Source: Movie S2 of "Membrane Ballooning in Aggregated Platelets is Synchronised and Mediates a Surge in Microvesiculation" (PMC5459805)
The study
The authors film live human platelets on coated glass by spinning-disc confocal microscopy. They study membrane ballooning, a known change of platelet shape, and ask how its timing in different platelets is controlled, testing calcium, thrombin and other signals.

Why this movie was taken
It tests thrombin supplied from outside. Washed human platelets (no plasma), loaded with the calcium dye Fluo-4 (green, brighter when cytosolic calcium rises), settle on a collagen-coated surface in buffer with 1 mM calcium; α-thrombin is added. The paper's text does not state when it is added on the movie's clock, nor its dose here. The grey layer appears to be a transmitted-light image, though the text does not say so. Single panel, at 25 °C. The printed clock runs from 0 to about 31 min 32 s. Scale bar 5 µm. No annexin-V colour is mentioned for this experiment.

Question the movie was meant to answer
What happens to the shape and calcium signal of collagen-adherent washed platelets when thrombin is added, and how are any changes timed from cell to cell?

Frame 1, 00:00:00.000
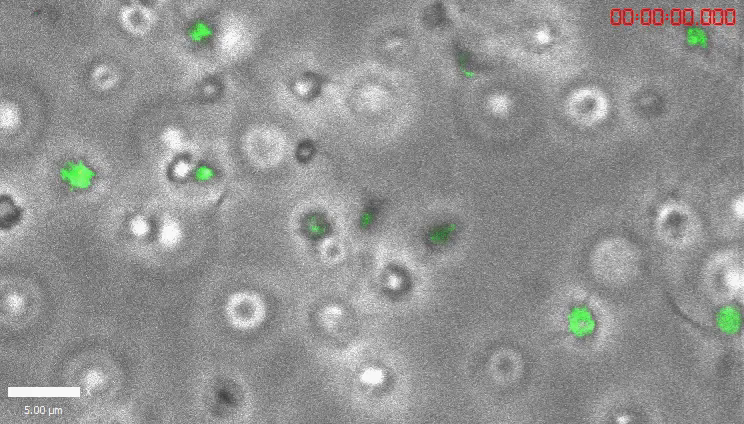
Human platelets are settling on collagen, the matrix protein they would meet in a damaged vessel wall. Collagen normally engages integrin α2β1 and GPVI. GPVI signals through PLCγ2 to release stored calcium and open calcium entry, and the 1 mM calcium outside can sustain that rise. Thrombin adds a second input by cleaving PAR1 and PAR4, which drive Gq-mediated calcium release and G12/13–Rho contraction. In strongly stimulated platelets, sustained calcium is known to accompany phosphatidylserine exposure and ballooning, in which salt and water entry swells membrane that has lost its cytoskeletal support. The experiment asks whether added thrombin triggers this, and whether neighbours respond together or each on its own schedule.

At the start the population is already uneven. About ten small platelets, roughly 2 µm across, give Fluo-4 signal: several are bright with ragged edges, suggesting contact activation on collagen, while the central ones are dimmer and one is elongated. Most other cells show no Fluo-4 and appear as rings or bright spots with halos; many are probably still above the focal plane, so their missing signal does not prove low calcium. No definite balloon is visible; the large pale discs could be defocused platelets. Whether thrombin is already present cannot be told.

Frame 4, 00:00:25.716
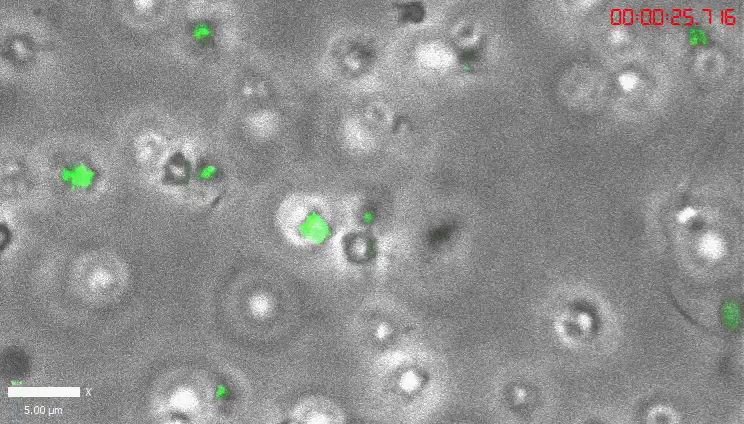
Individual platelets are switching calcium on and off independently, with no shared response that would mark thrombin's arrival. The dim platelet at the centre brightened strongly in Fluo-4 within about 13 s and stayed bright, filling a broader, angular outline. That fits store release through IP3, probably prolonged by calcium entry, as the cell engages collagen and begins to flatten.

Over the same interval, the elongated platelet lost its Fluo-4 signal while its dark body stayed put, so its cytosolic calcium probably fell as pumps cleared it. The bright platelet at lower right kept its signal at first, then lost it abruptly; a non-fluorescent body now lies there, so calcium recovery, lifting off or replacement are all possible. The far-left platelet remains bright with short projections, suggesting sustained activation.

Most unlabelled cells have changed position, supporting the idea that they are still suspended. No balloon is visible.

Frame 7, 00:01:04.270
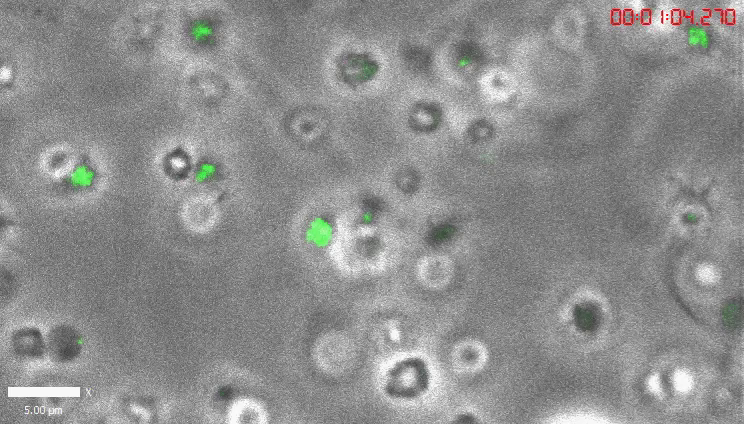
Platelets are still responding one by one, and more of them are reaching the collagen, with no simultaneous calcium rise that would mark thrombin acting on everyone. The central platelet has stayed brightly Fluo-4 positive since its earlier rise, so its calcium is sustained rather than a brief spike, probably because entry from outside tops up store release. It remains compact, with no balloon visible.

The elongated platelet has regained a weak signal, held through this interval while its body stayed put, which suggests its calcium is fluctuating rather than switched off for good. Faint Fluo-4 also appears in newly focused cells near the top centre and at lower right; this may be early activation, or simply resting dye entering the confocal plane. The far-left platelet has lost its side projection but kept its calcium high, so it has probably retracted it.

At lower left, a smooth dark disc drifted with a small fluorescent spot at its edge. It could be a swollen platelet, but nothing shows it swelling here.

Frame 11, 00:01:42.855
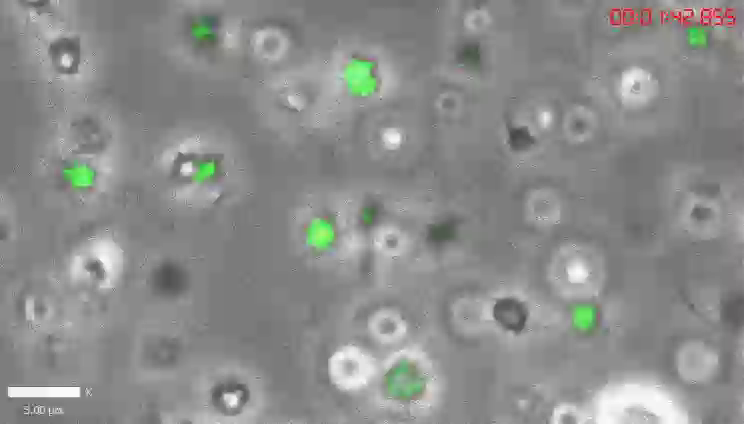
Two more platelets have gone from faint to strong calcium signalling, each at its own pace. The top-centre platelet stayed weakly Fluo-4 positive until about 1:17, then brightened across its whole body within one 13 s step. The lower-right one climbed more gradually, through an intermediate level at 1:17, to full brightness by 1:30. Both held their signal, so store release is probably being sustained by calcium entry. Their earlier faint signal now looks like dye in newly landed cells before the main rise, with a delay perhaps set by how quickly enough GPVI engages collagen.

A third platelet at lower centre is beginning to show patchy Fluo-4 signal, still weak. The elongated platelet stays dim and the central one bright, so these close-spaced rises do not mark a field-wide thrombin response, though thrombin acting with variable delays is not excluded. The bright cells remain compact with irregular edges, and none has clearly ballooned.

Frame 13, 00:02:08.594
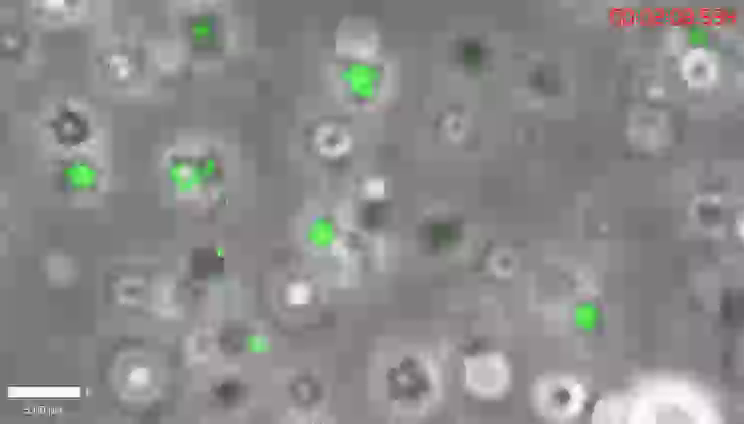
The platelets that had already committed to a strong calcium rise are holding it, while weaker signals come and go. The central, top-centre, far-left and lower-right cells all stay brightly Fluo-4 positive and compact, consistent with calcium entry balancing the pumps. By contrast, the lower-centre platelet lost its patchy signal within 13 s although a dark body remains there, so my suggestion that it was beginning a rise was premature; a brief transient or a shift out of focus would explain it. The small dim platelet just right of the central one also went dark by 1:55 and has not recovered.

On the left, Fluo-4 appeared between 1:55 and 2:08 around the bright-centred body touching an already active platelet. This is probably a neighbour's own calcium rise, though spreading of the active cell is possible. A small fluorescent cell or fragment also appeared at lower left, probably newly settled.

These scattered changes still show no common thrombin onset, and no balloon is evident, although image compression hides fine outlines.

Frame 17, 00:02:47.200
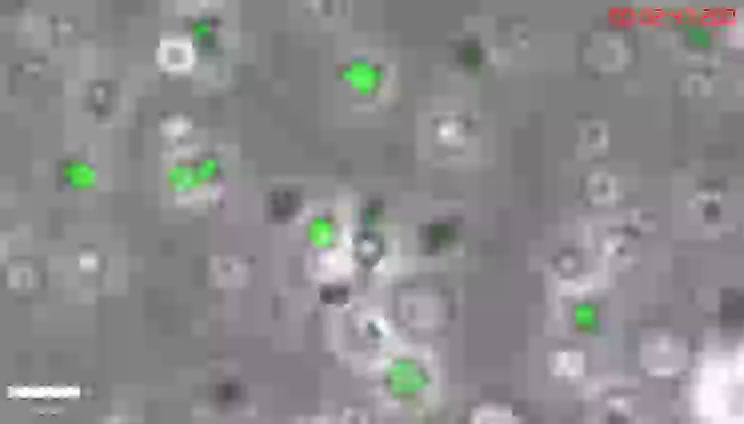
The lower-centre platelet has now made a strong calcium rise, after a hesitant start. Its body stayed put while patchy Fluo-4 returned by 2:21, weakened at 2:34, then filled the cell by 2:47. With its earlier brief signal, this looks like repeated store release that was cleared until a later burst held, probably once more GPVI was engaged or calcium entry opened; slight focus shifts could contribute to the flicker. Whether this rise will last is not yet known.

The top-centre, central, far-left and lower-right platelets keep their calcium high. The top-centre cell has pointed edges at 2:21 and 2:34, consistent with actin-based protrusions rather than swelling. The small platelet right of the central one is faintly Fluo-4 positive again at 2:21, vanishes at 2:34 when a refractile loose cell lies over it, and returns at 2:47, so masking explains at least part of its flicker.

The small fluorescent cell at lower left left its place by 2:21, so it was not firmly attached. Only one cell joined the bright group, which still gives no common thrombin onset, and none has clearly ballooned.

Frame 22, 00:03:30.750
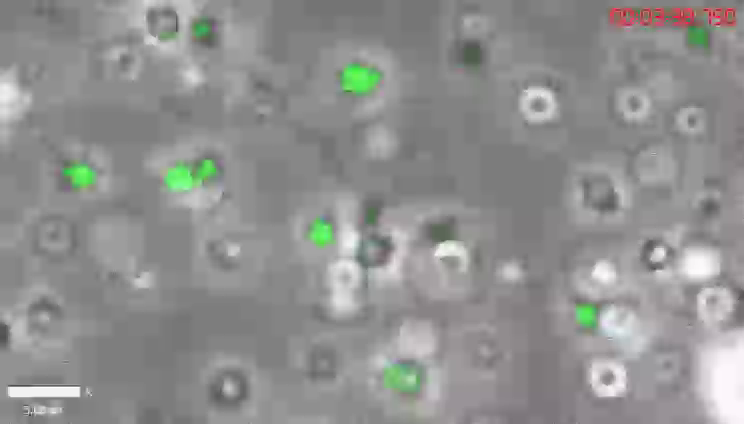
The platelets that had committed to a calcium rise are sustaining it and working their actin rather than ballooning. The far-left, paired left, central, top-centre and lower-right cells stay strongly Fluo-4 positive. At 3:25, when outlines are sharpest, the far-left and top-centre cells show short pointed or ragged margins, and the top-centre cell has broadened slightly. This fits protrusion and early spreading on collagen, with no smooth swollen membrane evident.

The lower-centre platelet held its calcium rise to at least 3:25, so its later burst lasted longer than its early flickers. Its patchier signal at 3:38 may be the start of a fall, but a suspended cell lies against it and could be masking it.

Near the top left, a ring-shaped cell gained faint, patchy Fluo-4 from 3:13, probably as it landed. The elongated and other dim platelets remain weak. No shared calcium rise has appeared, so nothing yet marks thrombin's arrival.

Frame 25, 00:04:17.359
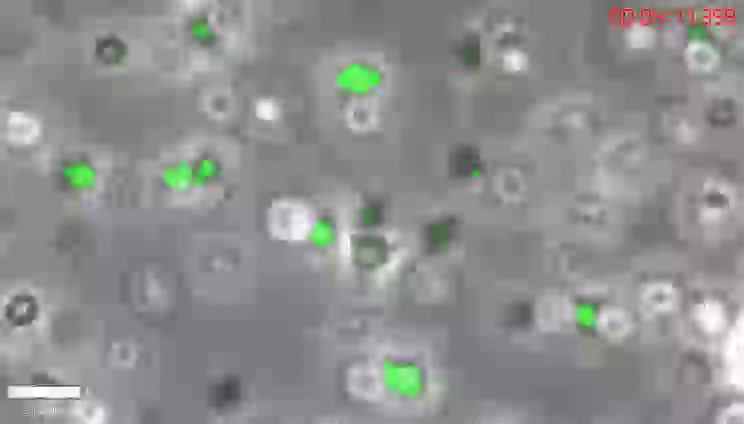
The committed platelets are keeping calcium high, and the lower-centre one shows the clearest change. Its Fluo-4 signal stayed patchy until 3:51, then filled its body by 4:04 and held at 4:17, so the possible fall I raised did not become a lasting recovery. Either its calcium dipped and was re-released, or the cell lying over it, gone by 4:04, had hidden a continuous rise.

The top-centre platelet remains broad with pointed ends, suggesting slow actin-driven spreading. The far-left, paired left, central and lower-right cells stay bright and in place, while the dimmer cells beside the central one stay weak.

A dark cell came into focus right of centre by 4:04 and stayed put, so it has probably landed. At 4:17 a small Fluo-4 spot lies at its edge, perhaps a local signal or a fragment. The faint ring-shaped cell near the top left had left its place by 4:04, so my suggestion that it was landing was premature. There is still no shared calcium rise and no clear balloon.

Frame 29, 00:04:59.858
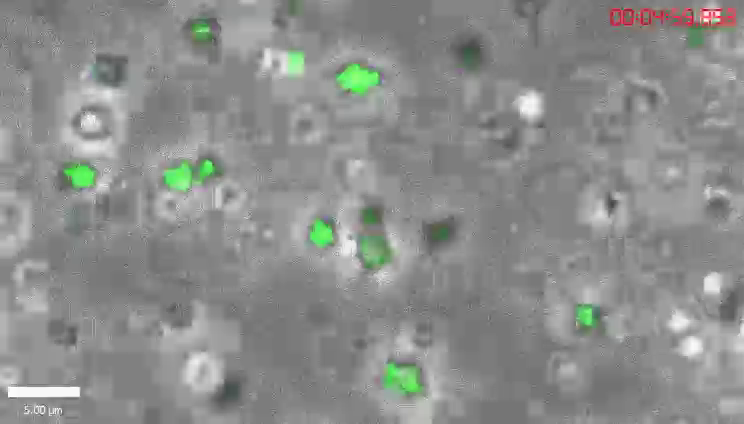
One more platelet is raising its calcium, gradually rather than in a burst. The larger of the dim cells just below and to the right of the central platelet was a weak ring at 4:17. It became angular by 4:30, then grew brighter in Fluo-4 by 4:43 and remained so at 4:55, though still well below its strongly active neighbours. This probably reflects slow store release as it makes closer contact with collagen, although settling into the focal plane could contribute. The other two dim cells beside it stay weak, so even touching or near neighbours do not rise together.

The far-left, paired left, central and top-centre platelets hold high calcium with angular or pointed margins. The lower-centre cell stays active but turns patchy from 4:30, perhaps from uneven thickness as it reshapes.

The dark cell right of centre had left its place by 4:55, so I was wrong to say it had probably landed. A strongly Fluo-4-positive cell is newly in focus beside the top-centre platelet at 4:55, probably carried in already active. Neither a common thrombin response nor a clear balloon is visible.

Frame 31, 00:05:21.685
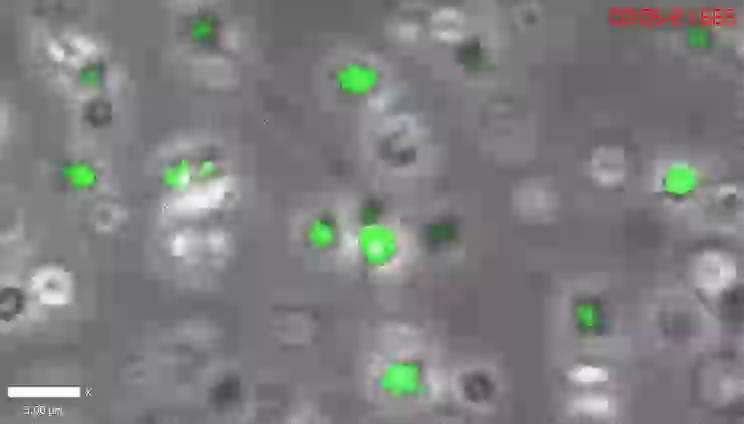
The dim platelet touching the central group has now committed to a strong calcium rise. It was still weak at 4:55, bright across its whole body by 5:08, and held that level at 5:21, so my description of its rise as gradual covered only the lead-in to a burst. This fits slow early store release that became self-amplifying, probably with calcium entry following. Its outline is also broader and rounder than before. Swelling is possible, but at under 3 µm, with signal throughout, it is not a clear balloon.

A smooth, round, strongly Fluo-4-positive platelet appears at far right at 5:21, either newly arrived or shifted from nearby. Near the top left, another has held its place with a weaker signal since 5:08. The lower-centre cell has filled again, so its patchiness did not mark recovery.

Suspended cells have shifted widely and some are streaked, and the transmitted light falls by about a tenth across the whole field in the same step. The bath was probably disturbed, and adding thrombin could do this, but so could drift and a change in the light. The remaining dim neighbours stay weak, so no shared response is evident.

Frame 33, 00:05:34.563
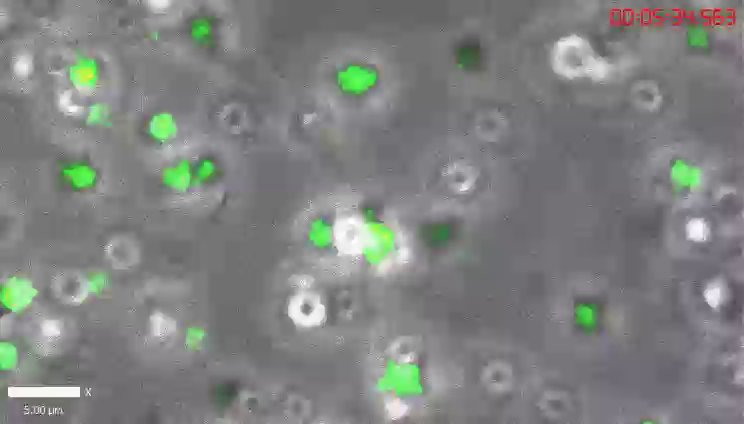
Several platelets have become Fluo-4 positive almost together, the first clustered calcium response in this movie. Within 13 s, about six new signals appear across the left side, and the weak cell near the top left brightens strongly. The dark body below that cell has stayed put and now signals faintly, suggesting its own calcium rise. Most of the others occupy places without a fluorescent cell before, so already active platelets may have been carried in as suspended cells moved again.

Thrombin acting through PAR1 and PAR4 could raise calcium even before firm collagen contact, so this is a plausible arrival, but not proof. The dim platelets right of the central group and near the top remain weak, so any response is not uniform.

The lower-centre cell has pointed corners, and the far-right cell has changed from round to angular, fitting actin-driven reshaping rather than ballooning. The left pair is now clearly two separate active cells, supporting a neighbour's own rise. No clear balloon is visible.

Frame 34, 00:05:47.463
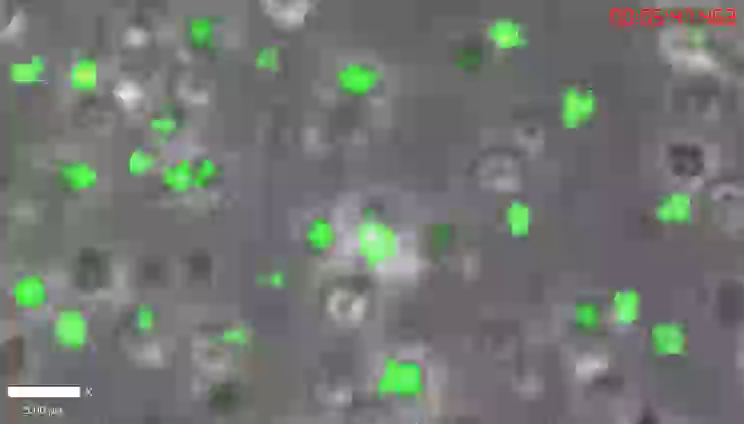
The wave of already active platelets now spans the field, which strengthens the case that thrombin has reached them. Within 13 s the strongly Fluo-4-positive cells rise from about 18 to 26, appearing across the upper and lower right, where they were sparse, and joining others on the left. Most lie where no cell was in focus, so they were probably carried in already active. Earlier in the movie, nearly all loose cells that came into focus were dark. PAR1 and PAR4 signalling would explain the change, since thrombin can raise calcium in suspension, although flow delivering collagen-activated cells remains possible.

The collagen-attached top-centre, central, far-left, paired and lower-right platelets hold their places and their high calcium, perhaps with little room for the dye to report more. The weak cells near the top and right of the central group still do not rise, so sensitivity, dye loading or focus must differ.

The faint signal in the body below the bright top-left cell has gone, so I cannot support a sustained rise there. The new cells are compact or angular, with no clear balloon.

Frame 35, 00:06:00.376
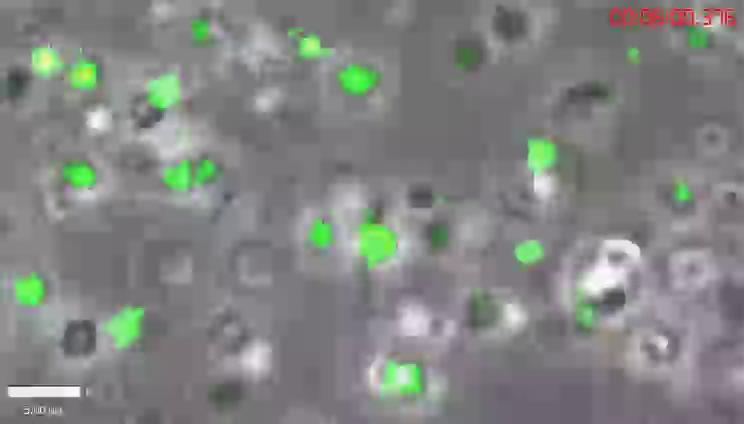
The burst of high-calcium platelets is proving to be mostly a passing population. Within 13 s nearly all the cells that appeared at 5:47 on the right have left their places, while other strongly Fluo-4-positive cells sit elsewhere, one smooth and oval to the right of the central group. A few do seem to stick: the bright cell at the left edge, present since 5:34, holds its place. Platelets activated in suspension, plausibly through PAR1 and PAR4, would look like this before and during attachment, but the case for thrombin remains circumstantial.

The collagen-attached central, top-centre, far-left and paired platelets stay put with high calcium, as does the bright cell near the top left. The lower-right platelet looks dimmer, but a refractile body or small clump now lies over it, so masking is likelier than calcium recovery. The weak cells near the top and right of the central group still do not respond.

The larger central platelet looks round but remains under 3 µm and filled with Fluo-4, so it is not a clear balloon.

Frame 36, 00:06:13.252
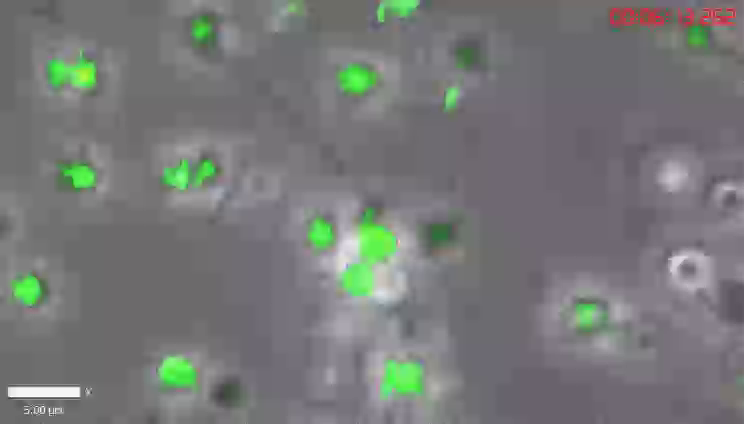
The movement of loose cells has made it easier to tell which platelets are anchored. Within 13 s most of the suspended cells around the centre and right are gone, including the smooth oval one, while the central, top-centre, paired, far-left and lower-centre platelets hold both their places and high Fluo-4. Collagen adhesion, normally through α2β1 and GPVI, would explain that resistance. The lower-right platelet is clearly Fluo-4 positive again now that the body over it has left, supporting masking rather than calcium recovery.

A smooth, round, strongly positive body about 2.5 µm across now touches the larger central platelet. It was absent at 6:00, so it is probably an already active platelet that has been caught there; a balloon growing from the central cell is possible, but no growth was seen. Near the top left, a second bright cell now abuts the anchored one, perhaps the start of adhesion between platelets.

The two weak cells still do not rise, so responsiveness remains individual.

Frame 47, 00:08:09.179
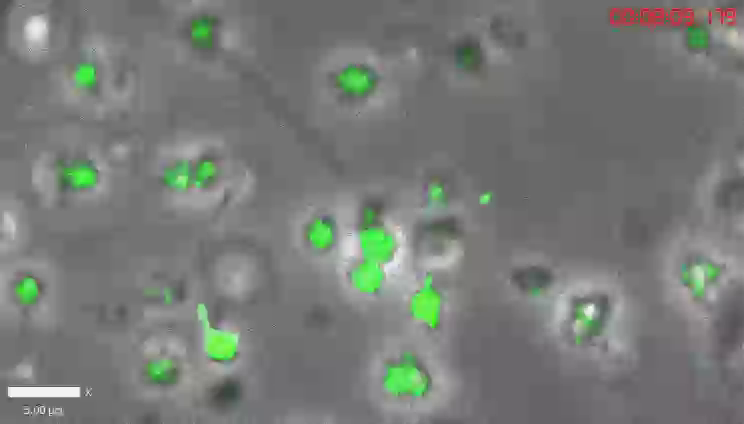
Collagen is still recruiting platelets one at a time, and two of them start their calcium rise after landing. A cell that settled between the central group and the lower-centre platelet was only partly Fluo-4 positive at 6:51 and bright throughout by 7:04. It has since held its place and calcium while growing pointed ends, probably actin-based protrusions. At far right, another cell attached since 7:30 has brightened more slowly, still in patches. Both fit signalling that follows GPVI contact. By contrast, the cell at lower left was already bright when it appeared at 6:13 and has stayed, so recruits can also arrive active.

The smooth body touching the larger central platelet has stayed attached without enlarging, which favours a captured active cell over a growing balloon. The neighbour near the top left had left by 6:26, so the adhesion I suggested there did not last.

The lower-right platelet has become patchy around a refractile centre, from reshaping, an overlying cell or falling calcium. The weak cell right of the central group has lost visible signal, but a ring-shaped body now lies there, so masking is possible. The tailed cell at lower left is still shifting, so its tail may be motion blur. No clear balloon is visible.

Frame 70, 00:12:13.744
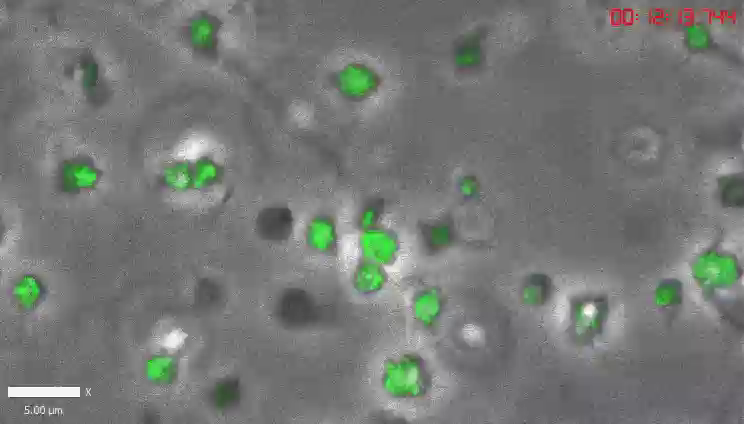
A first balloon-like change may be starting near the top left. The anchored platelet there was bright to 9:27, grew patchy by 9:39, and kept only weak Fluo-4 from about 10:44. As it faded, a dark, unlabelled extension grew from its underside, visible by 11:10. In platelets on collagen, salt and water entry is known to drive ballooning (PMC6012506), and here it could dilute the dye while a leaky membrane lost it. Calcium recovery, with another cell slipping underneath, could look similar. The weak platelet near the top has also gained a narrow dark projection by 12:13.

Calcium now differs in kind between cells. A platelet held beside the lower-right one is spiking, bright at 9:14 and 11:35 and nearly dark between, apart from a weaker rise near 11:00; this fits repeated store release and clearance. The far-right cell filled with Fluo-4 and broadened to about 3 µm by 8:47, then held. Beside it, a newly landed cell is brightening by 12:13. The weak cell beside the central group reappeared once uncovered, supporting masking.

The recent arrival below the central group kept its points to 11:35 and is now rounder, so it has probably retracted protrusions. Smooth dark discs drift through from 9:39, but none was seen swelling.

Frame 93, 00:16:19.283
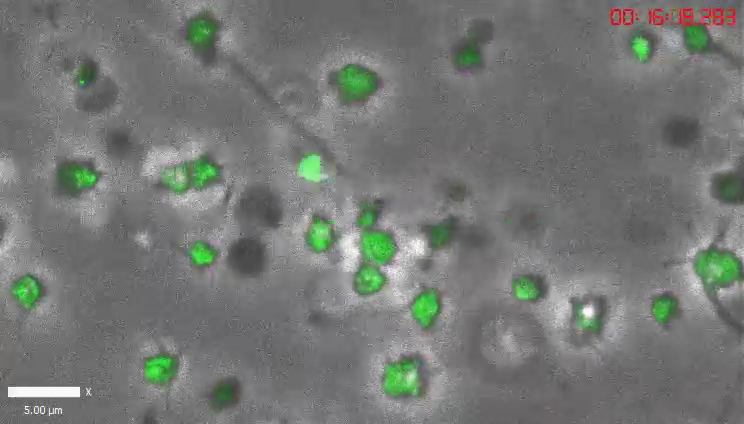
Two platelets are now carrying balloon-like lobes. Near the top left, the dark extension under the faded platelet rounded into a smooth, nearly unlabelled disc by about 13:05 and is slightly over 3 µm across by 16:19, while the body beside it stayed in place. On the weak platelet near the top, the narrow projection rounded from 12:27 and has grown to about 2 µm. Growth from a fixed body favours swelling by salt and water entry over capture of a drifting cell, although dark discs still drift by. The near-top platelet never gave a strong Fluo-4 signal, so a bright calcium rise need not be seen before a lobe.

The spiking platelet between the lower-centre and lower-right cells keeps alternating, bright at 12:27, 13:05, 13:57–14:23, 15:01 and 15:27–15:53, and dim between. It shows no lobe. A platelet that landed left of the central group by 12:52 also fluctuated before staying bright from 15:39, while a small cell upper right of the group lost nearly all signal.

The top-centre platelet has re-extended points and broadened beyond 3 µm, consistent with actin-driven spreading. Its slowly dimming Fluo-4 may reflect bleaching, thinning or falling calcium.

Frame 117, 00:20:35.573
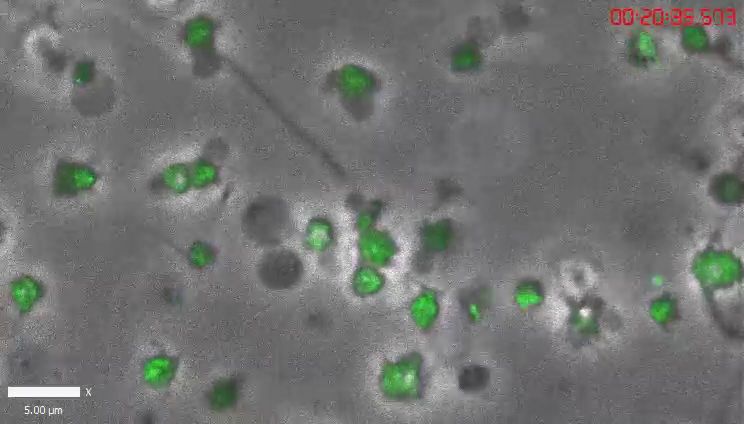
Ballooning is spreading to more anchored platelets, each on its own schedule. The top-centre platelet had no smooth lobe at 16:19; one is visible at its lower edge by 18:26 and is broader by 20:35. On the upper-left platelet that sits at the end of a long fibre, a small dark knob extended by about 1 µm near 17 min. The right-hand cell of the paired left platelets gained a lobe at about 18:26, and a small one lies at the top of the central group from the same time. The top-left disc has held its size. Salt and water entry into membrane detached from its cortex would explain these lobes; their low Fluo-4 may reflect diluted or leaked dye.

Left of the central group, a smooth disc went from about 2.6 µm near 18:00 to just over 3 µm by 20:00. It has no visible parent body, so refocusing is as likely as swelling.

Fluo-4 is falling in most bright cells, most abruptly in the central platelet, which nearly halved between 15:40 and 17:49. Bleaching or leakage probably contributes to the shared decline, but such a step may be real calcium recovery or dye loss. The spiking platelet still alternates, dark near 19:00 and bright again by 19:32.

